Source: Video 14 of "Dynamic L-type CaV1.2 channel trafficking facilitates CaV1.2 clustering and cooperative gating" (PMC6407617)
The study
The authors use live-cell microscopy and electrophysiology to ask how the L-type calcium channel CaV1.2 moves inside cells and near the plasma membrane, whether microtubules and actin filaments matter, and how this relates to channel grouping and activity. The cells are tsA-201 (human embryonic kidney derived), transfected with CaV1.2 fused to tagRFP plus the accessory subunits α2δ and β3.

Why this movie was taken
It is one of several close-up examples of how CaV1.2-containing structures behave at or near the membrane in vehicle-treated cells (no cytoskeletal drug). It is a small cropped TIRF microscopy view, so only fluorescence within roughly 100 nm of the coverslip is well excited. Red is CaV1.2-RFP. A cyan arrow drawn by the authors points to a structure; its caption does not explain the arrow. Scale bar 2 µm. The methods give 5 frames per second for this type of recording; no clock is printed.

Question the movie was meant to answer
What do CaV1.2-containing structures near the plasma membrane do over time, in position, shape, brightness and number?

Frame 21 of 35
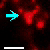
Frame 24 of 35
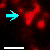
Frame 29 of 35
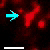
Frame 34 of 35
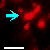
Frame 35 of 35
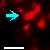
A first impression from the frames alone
A channel-rich stem necks and separates while the arm at the other end stays joined. Seen: after frame 29 the stem's neck dims while its tip stays bright. A faint link remains at frames 32-33, and a gap is present at frames 34-35. The remaining piece is compact, and the arm link persists throughout. At 5 frames per second, visible necking takes about 1 s. Known: endosomal tubules are pulled by motors and cut by dynamin, actin and ER contacts in other cells. Inference: this CaV1.2 compartment may produce a carrier at one locally controlled neck. TIRF alone cannot exclude a thin residual tether or a neck that has lifted out of the evanescent field.

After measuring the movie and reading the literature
Channel-filled compartment stretches, thins and sheds a piece
In one event in one cell, a blob of membrane carrying calcium channels grows a short stem whose neck dims over about one second until its tip looks like a separate spot, which is the splitting event the authors made this movie to show.

What cannot be tested comes first. One event in one cell, in one colour, cannot show that membrane was cut. There is no membrane marker, no view above the evanescent field, no bleaching of one piece, no machinery marker, and no frame after 35.

What is seen: the arrowed structure is a large CaV1.2-rich body. From about frame 16 its lower end extends as a stem, with the tip advancing about 0.2 µm/s. From frame 29 to 35 the weakest point between tip and body drops from 217 to 62 grey levels while the tip stays at 218-225. The gap between the body and a neighbouring, apparently separate spot reads the same, 62, in frame 35. Only that one frame is so dark; frame 34 still has residual signal. At 5 frames per second this takes about 1.2 s. The upper arm stays joined in 35 of 35 frames, though clipping near 221 would hide partial thinning. Drift and repeated frames do not explain the neck.

Is it fission? Sliding the final spot back as a rigid object predicts a darker neck than is seen in frames 30-34, which favours a stretched link over two rigid spots. Against this, the fit is rough, frame 29 shows no excess, body-plus-stem signal falls 16% while the neighbour falls 8%, and the brightest spot within the body drifts toward the stem beforehand. A hidden tether, a lifted neck or a deformable second carrier remain possible. I put ordinary fission at about 60%.

Do other movies help? Three of five show apparent splits, but the full pattern was established in none. Time-reversed merges are as common (78 vs 82; 35 vs 33), so counts alone cannot tell fission from crossing. No drug-treated TIRF movie is available.

The source paper already reports the event. Its legend calls Video 14 an example of fission, Fig. 5Aiv-Biv shows a vesicle splitting in two, and Fig. 5D plots fission frequency, reduced by nocodazole and cytochalasin-D. Fig. 1E shows moving structures without pointing out a split. The supplement figure images could not be opened. Neck scission of endosome buds and transient recycling tubules are known in other cells, and CaV1.2 is placed on Rab4, Rab7 and Rab11 endosomes. What is left is a description of geometry and timing in one resolution-limited event; local control of the neck is untested.

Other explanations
(a) A thin tether persists below detection, or the neck lifts out of the evanescent field: about 20%. For: TIRF depth is about 100 nm, only 1 dark-gap frame, and body-plus-stem signal falls 16% in frames 31-35 against 8% in the neighbour. Against: the tip stays bright and the gap reaches the control level. Not testable here.
(b) Two distinct overlapping carriers slide apart: about 19%. For: splits and merges are equally common in companion movies, and the brightest spot inside the body drifts toward the stem in frames 8-20. Against: the rigid-piece model underpredicts neck signal in frames 30-34, and no separate spot is resolved before frame 16. A deformable second carrier is not excluded.
(c) Imaging artefact such as drift, bleaching, compression or repeated frames: about 1%. Against: the neighbour is stable and every frame differs.

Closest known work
Nearest: PMC6407617 (source, opened): the same movie presented as fission, with event rates under cytoskeletal drugs. Left as new: only the description of geometry and timing in 1 event (stem necks, arm stays joined).
PMC9274145 (opened, passages): endosome bud fission with actin and coronin at the bud neck and ER contact, COS-7 late endosomes, 2 s frames. Same: bud splits at a neck. Differs: other cargo, identified compartment and machinery.
PMC8353527 (opened, passages): short-lived Rab11a tubules, and long-lasting tubules on LITAF/CDIP1 loss. Same: transient recycling tubules. Differs: confocal, no CaV1.2.
PMC8197997 (opened, passages): review placing cardiac CaV1.2 on Rab4, Rab7 and Rab11 endosomes. In the passages read, no necking is described.
PMC4071412 (opened, passages): review of motors and actin in endosome deformation and scission.
PMC5412567, PMC4021352 and PMC7239482: search abstracts only; ER contact, motor tension and dynamin in tubule fission.

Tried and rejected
Mass balance of body, stem and piece: not usable, because red clips near 221. Automated split counts as evidence of fission: rejected, because time-reversed counts are equal. The looser detector also flagged 3 splits in the main movie at threshold 100 in earlier frames (8, 13, 24), none at the stem, and its 3-frame hold cannot catch a separation at the end of the movie. Neck-width measurement: not informative, because stem widths of 3-6 px (1.5-3 true pixels) are at the sampling limit. Rigid-piece model for frames 22-29: not informative because of clipping. Supplement figure images: could not be opened.

